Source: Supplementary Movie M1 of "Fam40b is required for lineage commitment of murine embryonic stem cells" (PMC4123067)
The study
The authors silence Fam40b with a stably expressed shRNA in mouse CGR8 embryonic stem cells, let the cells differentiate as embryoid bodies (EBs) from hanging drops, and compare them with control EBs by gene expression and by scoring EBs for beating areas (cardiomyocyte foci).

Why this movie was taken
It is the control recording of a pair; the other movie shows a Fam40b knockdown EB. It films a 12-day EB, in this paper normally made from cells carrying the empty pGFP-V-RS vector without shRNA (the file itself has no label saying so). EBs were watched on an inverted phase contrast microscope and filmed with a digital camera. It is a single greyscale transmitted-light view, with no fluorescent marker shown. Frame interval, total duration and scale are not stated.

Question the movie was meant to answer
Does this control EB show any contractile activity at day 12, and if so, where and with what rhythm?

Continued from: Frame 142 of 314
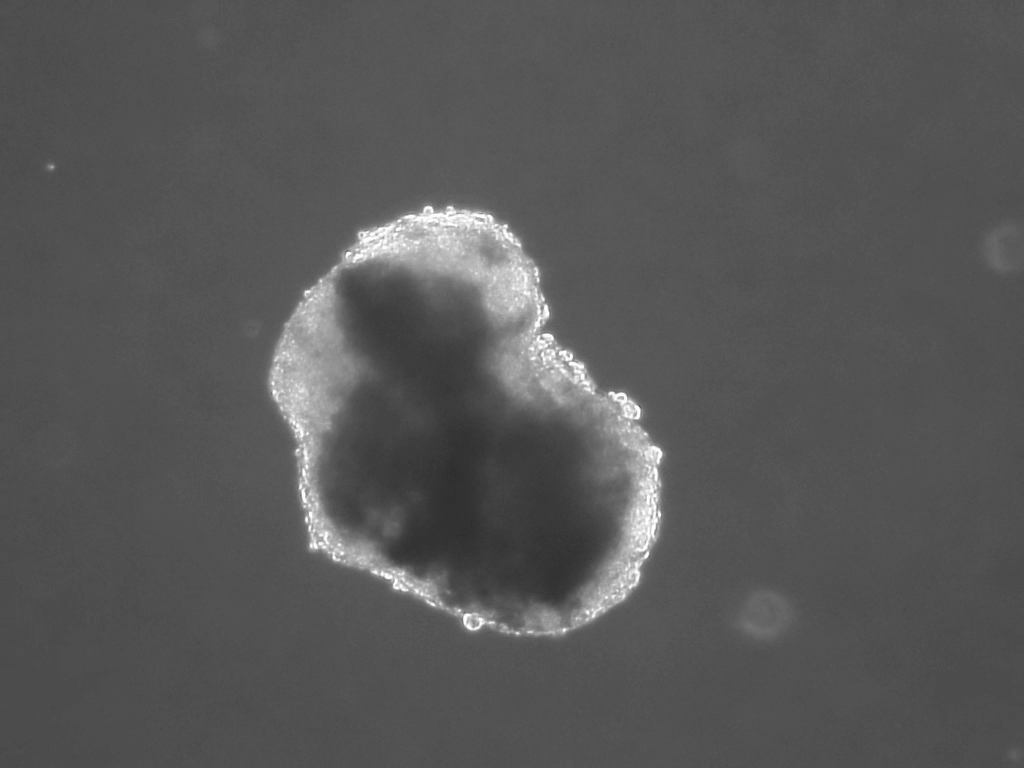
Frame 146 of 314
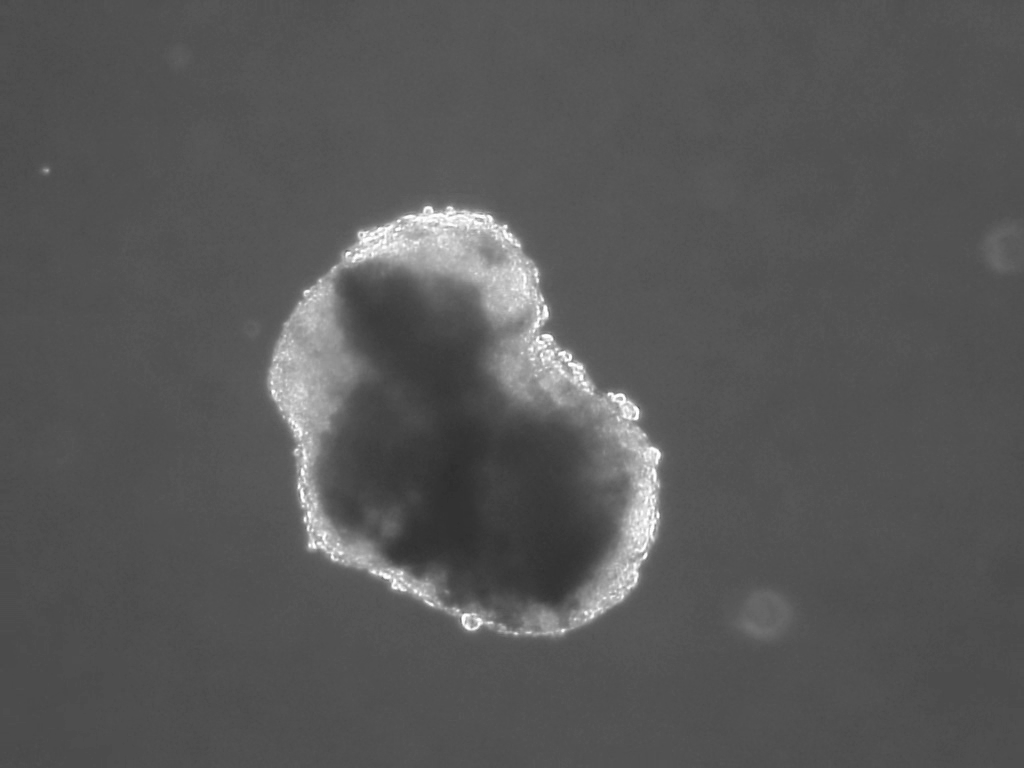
The embryoid body fires an eighth twitch on schedule, so its cardiomyocyte focus still behaves like tissue paced by a recurring spontaneous discharge. Within about two frames the larger lobe's rim, the waist cells and the cell on its far margin step together in the usual direction. They hold for about a frame and then come roughly halfway back by the end, while the smaller lobe's outer end moves much less. The drifting speck keeps a steady course through the step and the start of recovery, so flow does not explain the abrupt start or the reversal. Sarcomere shortening is probably giving way to calcium clearance, with about half of the recoil still to come.

This onset falls about 20 frames after the seventh, the third gap in a row of about that length, which supports a fairly regular pacemaker. The repeated pivot favours one dominant focus but still does not reveal where it lies.

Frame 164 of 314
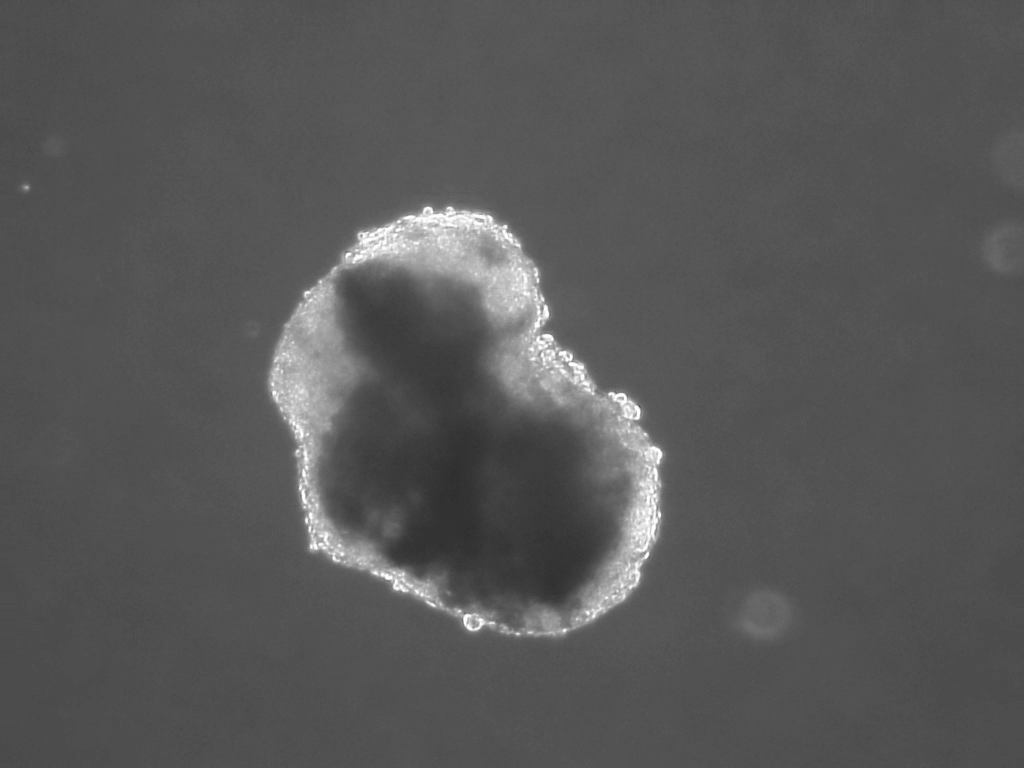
The embryoid body relaxes from its eighth twitch and then rests, so that event also counts as a contraction with recoil. Early in the interval the larger lobe, the waist cells and the rounded cell on its far margin ease back together through the remaining half of the swing. They then hold nearly still to the end, and the smaller lobe's outer end moves little. The medium speck keeps drifting largely against this recoil, so the return probably comes from sarcomeres releasing as calcium is cleared and from stretched passive tissue springing back.

No ninth twitch is visible about 21 frames after the eighth began. The earlier gaps ran from 17 to 22, so the pacemaker is near the long end of its range but not yet late. The pacemaker cells are probably still depolarizing toward threshold in diastole. A quiet tissue adds nothing about where the focus lies.

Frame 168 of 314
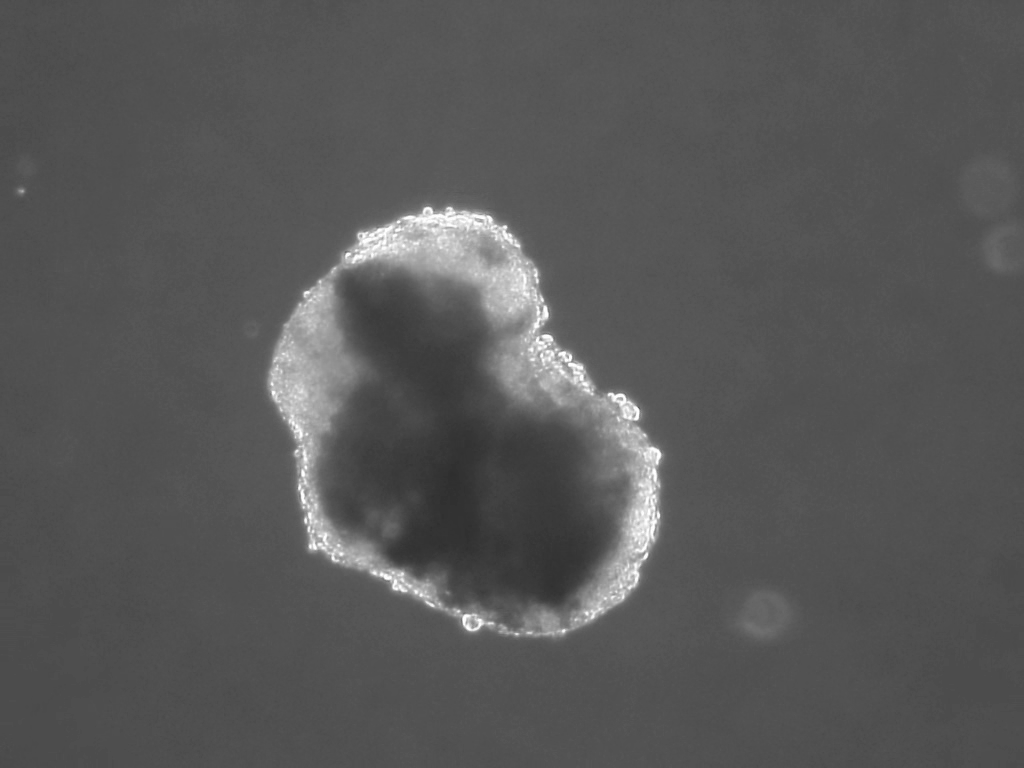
The embryoid body fires a ninth twitch, so its cardiomyocyte focus keeps discharging at close to its earlier pace. The pull begins right after the resting frame: within about one frame the larger lobe's rim, the waist cells and the rounded cell on its far margin are through most of their swing in the usual direction, and they peak in the next. They then recover about two thirds of the way by the end, while the smaller lobe's outer end moves much less. Drifting specks continue their course as the tissue turns back, so flow does not explain the reversal. This is probably fast calcium-triggered shortening followed by slower calcium clearance and elastic recoil, with relaxation still unfinished.

The onset falls about 22 frames after the eighth, matching the longest earlier gap and ending a run of three near 20. The pacemaker is therefore recurrent with modest variation, and no rate per minute follows. The swing is almost the same size at every beat, which suggests that much the same cells contract each time. The same pivot recurs, favouring one dominant focus without placing it.

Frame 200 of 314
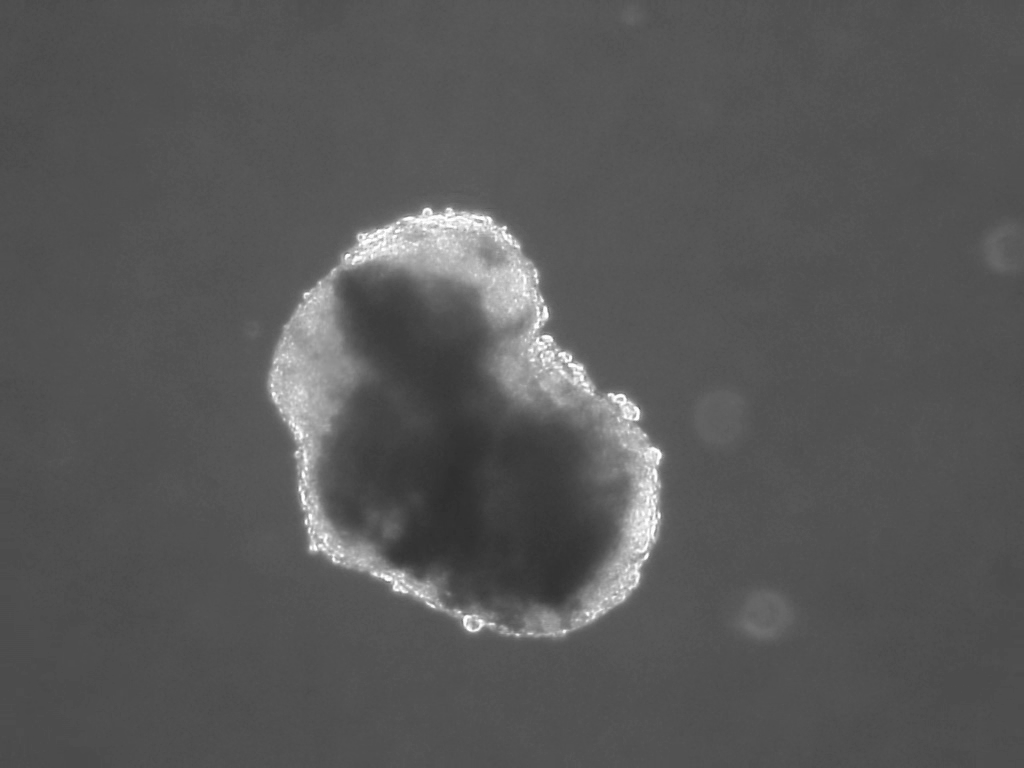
The embryoid body relaxes from its ninth twitch and then fires a tenth, so its cardiomyocyte focus keeps discharging. After the remaining recoil and a rest, the larger lobe's rim, the waist cells and the cell on its far margin shift together about midway through the interval, in the usual direction. They peak within about two frames, are mostly back about three frames later and then stay nearly still. An out-of-focus particle drifts steadily toward the body throughout, so flow does not explain the reversal.

Probably another calcium transient shortened the sarcomeres and was then cleared, letting the passive tissue spring back. The tenth onset, near frame 183, falls about 18 frames after the ninth, so the pacemaker still looks recurrent with modest variation.

In the very last frame the larger lobe has begun to move again by a small fraction of its usual swing, probably the start of an eleventh twitch about 17 frames after the tenth. The shared movement still hides the focus.

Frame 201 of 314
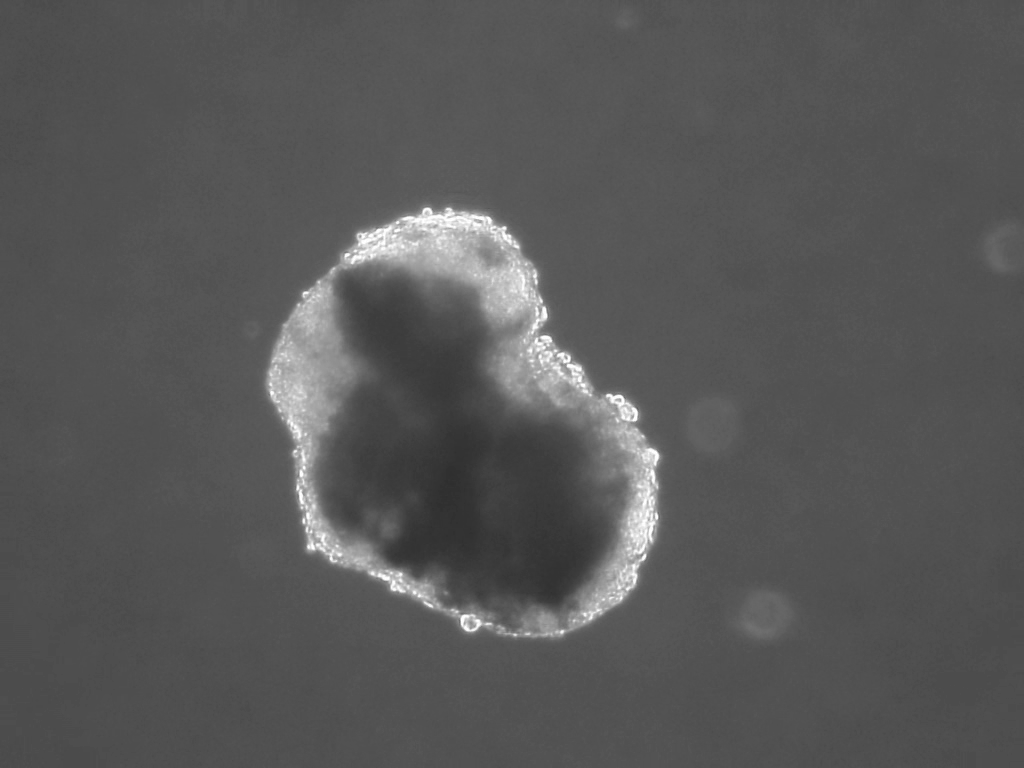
The embryoid body carries its eleventh twitch from a barely visible start to almost full displacement, with its cardiomyocyte focus discharging again after the rest. Within a single frame the larger lobe's rim, the waist-side cells and the rounded cell on the far margin shift together through most of their usual swing, in the usual direction. The movement shrinks toward the smaller lobe, whose outer end moves only about a quarter to a third as far. Several out-of-focus objects hold their places, which argues against a stage jolt. Other particles drift roughly the same way as the tissue, but so abrupt a step does not resemble their steady drift.

The step fits a fast calcium rise and sarcomere shortening, with no relaxation yet visible. The onset comes about 17 frames after the tenth, equal to the shortest earlier gaps, so the pacemaker is firing at the early end of its range. Both sides of the larger lobe again move together without clear narrowing, so the focus remains unlocated.

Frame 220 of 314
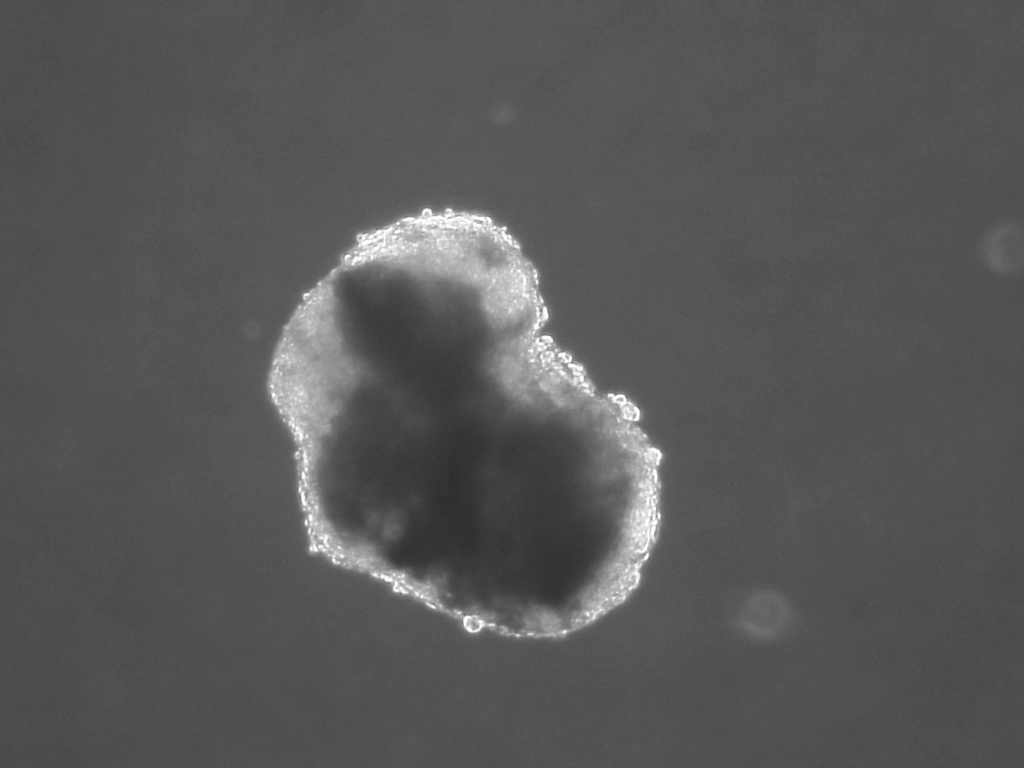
The embryoid body completes its eleventh twitch by relaxing, then rests, so the abrupt step seen last time now counts as a contraction with recoil. After peaking one frame in, the waist cells, the larger lobe's outer flank and the rounded cell on its far margin move most of the way back together within about two to three frames. They settle fully within about ten frames and then hold still, while the smaller lobe's outer end moves back by a much smaller amount. Particles in the medium keep drifting the opposite way during the recoil, so flow did not carry the tissue.

Probably the cardiomyocytes cleared their calcium, cross-bridges released and stretched passive tissue pulled the body back toward its resting posture. The focus would then have sat in diastole, its pacemaker cells depolarizing toward threshold.

In the last frame the larger lobe has just begun to shift again, by under a fifth of its usual swing, so a twelfth twitch is starting about 20 frames after the eleventh. Its site remains hidden.

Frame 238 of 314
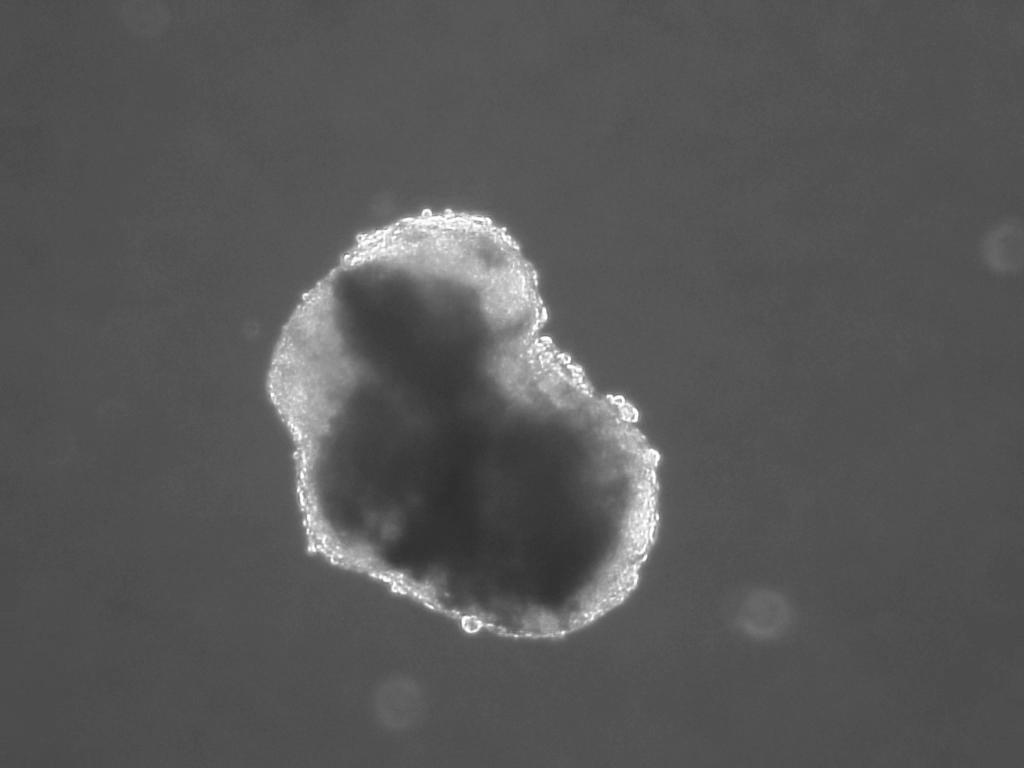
The embryoid body completes a twelfth twitch, rests and then starts a thirteenth, so its cardiomyocyte focus is still being paced spontaneously. Early on, the larger lobe and the rounded cell on its far margin swing fully in the usual direction and are mostly back within about four frames. They stay quiet for about a dozen more, then step the same way in the last frame, already through about two thirds of the swing, with the smaller lobe's outer end moving much less. The twelfth recoil runs against the drift of nearby particles, and other out-of-focus objects hold their places, so neither flow nor a stage jolt explains it. The thirteenth has not yet recoiled.

The twelfth began about 20 frames after the eleventh and the thirteenth about 18 frames after that, both inside the earlier range of 17 to 22. The pacemaker is therefore neither early nor speeding up; it keeps the same pace with modest variation. The shared pivot still does not locate the focus.

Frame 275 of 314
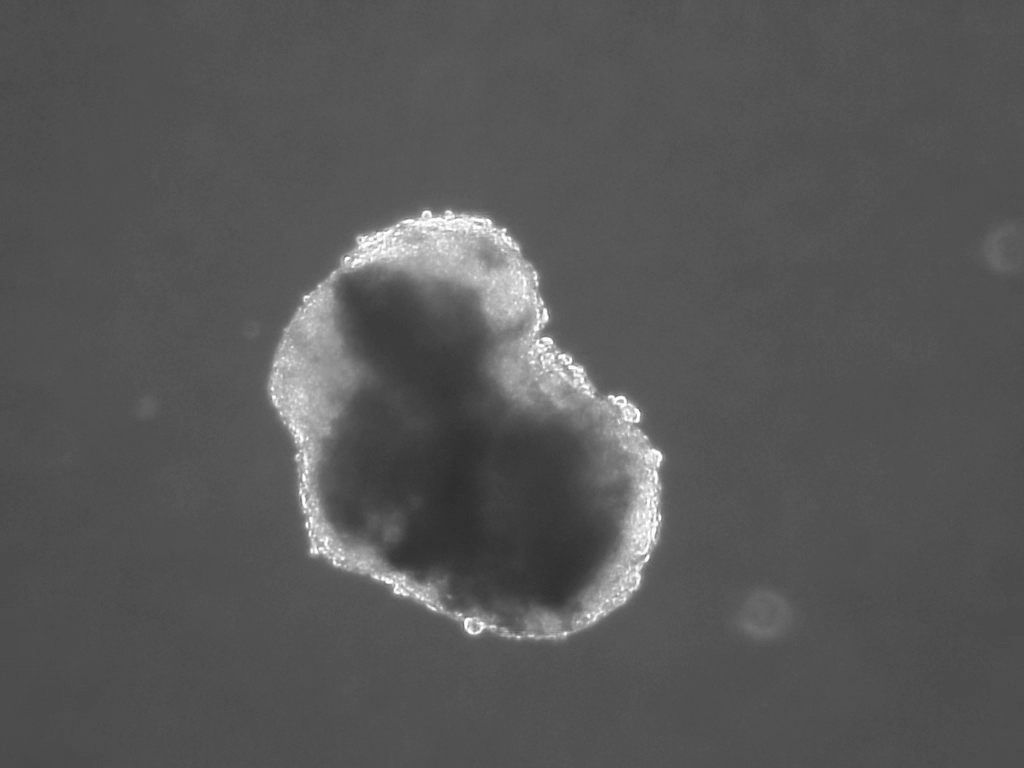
The embryoid body relaxes from its thirteenth twitch, rests, fires a fourteenth and rests again, so its pacemaker keeps working through this long stretch. The larger lobe, the waist cells and the rounded cell on the far margin return most of the way within about four frames of the start. Near frame 258 they swing together again in the usual direction, peak within about two frames and are mostly back by about frame 262. The smaller lobe's outer end moves much less each time. A nearby particle drifts partly against these returns and other objects hold their places, which again favours elastic recoil, probably as calcium is cleared and cross-bridges release, over flow or a stage jolt.

The fourteenth onset comes about 20 frames after the thirteenth, the usual spacing, so the focus neither paused nor skipped. The tissue then holds still to the end, about 17 frames after the fourteenth began, so the next beat is not overdue. The full sideways recoil argues against sustained shortening, but the focus remains hidden.

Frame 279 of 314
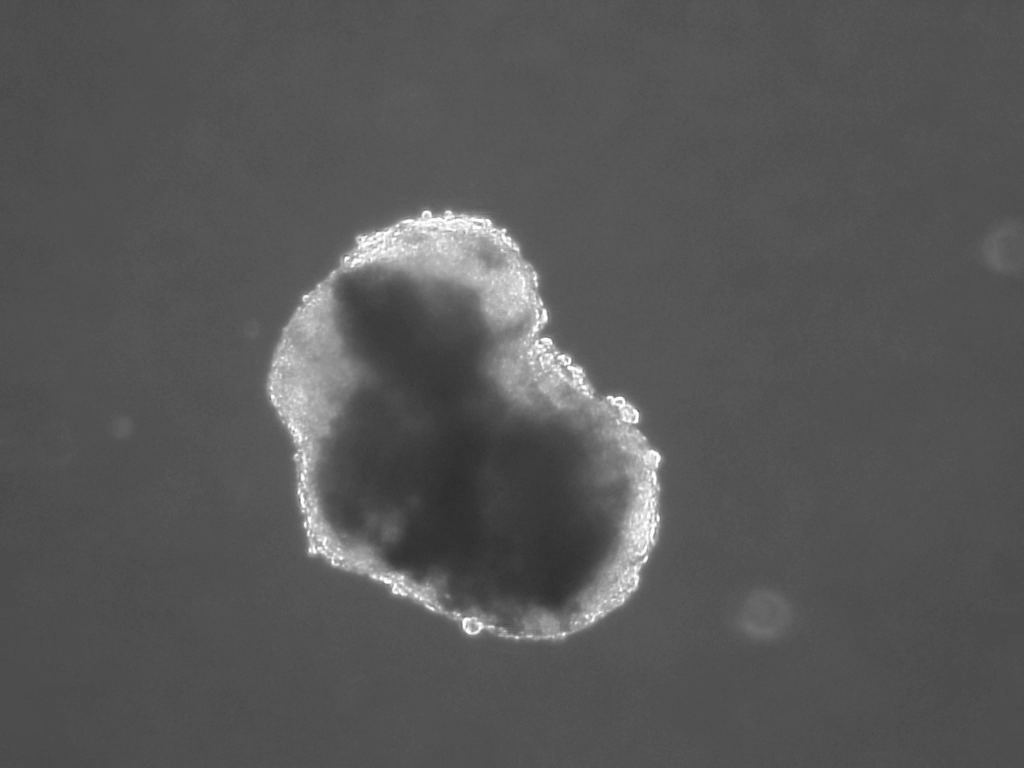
The embryoid body fires a fifteenth twitch, so its pacemaker keeps its pace. From rest, the larger lobe's rim, the waist cells and the rounded cell on its far margin step together over about two frames. They hold for about one frame and come roughly halfway back in the last, while the smaller lobe's outer end moves much less. A nearby particle keeps drifting steadily as the tissue turns back and larger out-of-focus objects stay put, so neither flow nor a stage jolt explains the reversal. Calcium-triggered shortening is probably giving way to calcium clearance and elastic recoil, still incomplete.

The onset falls about 18 frames after the fourteenth, inside the range of 17 to 22 seen so far. The swing is also as large as at earlier beats, so there is no sign that the focus is tiring or that excitation is failing to spread. The same pivot again leaves the focus unlocated.

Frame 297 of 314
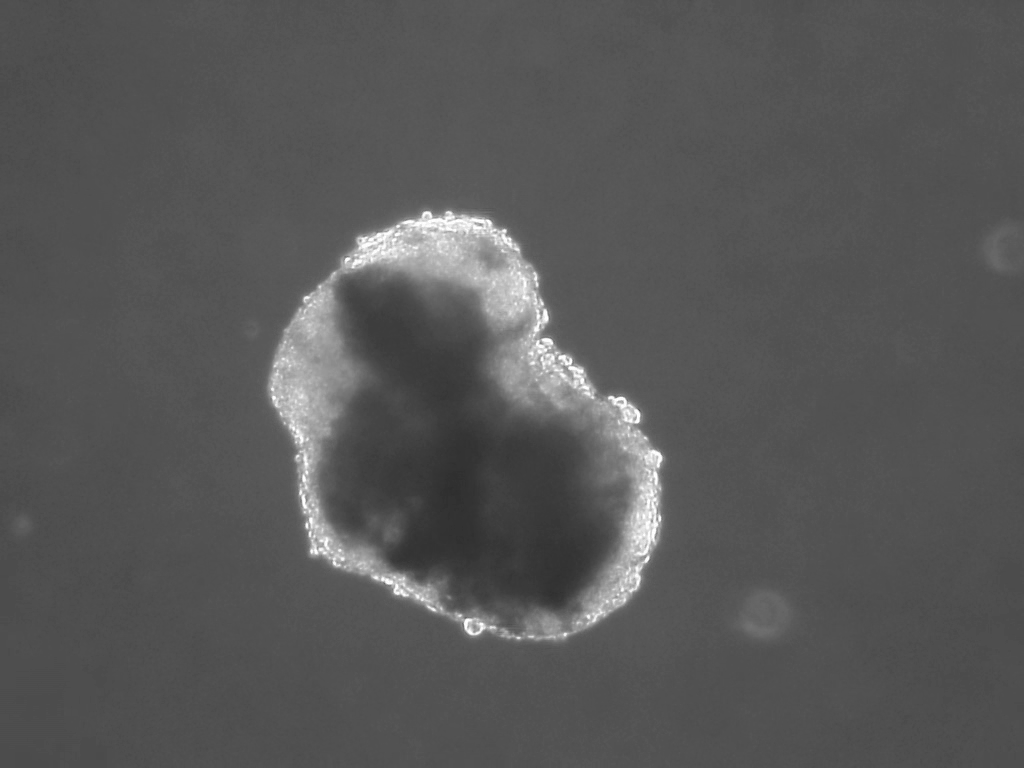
The embryoid body relaxes from its fifteenth twitch and then rests, so that pull too counts as a contraction with recoil. The waist cells, the larger lobe's outer flank and the rounded cell on its far margin move back together through the remaining half of the swing. Most of this comes within about two to three frames, after which they settle and stay nearly still, and the smaller lobe's outer end moves little. A particle in the medium drifts steadily, largely against this return, so the recoil probably reflects calcium clearance, cross-bridge release and the spring of stretched passive tissue.

No sixteenth twitch is visible about 21 frames after the fifteenth began. That is within the usual spacing, near its long end, so the pacemaker is close to its expected firing time but not clearly late; its cells are probably still depolarizing toward threshold. The tissue returns to almost its earlier resting posture, which argues against sustained shortening, but this quiet phase cannot locate the focus.

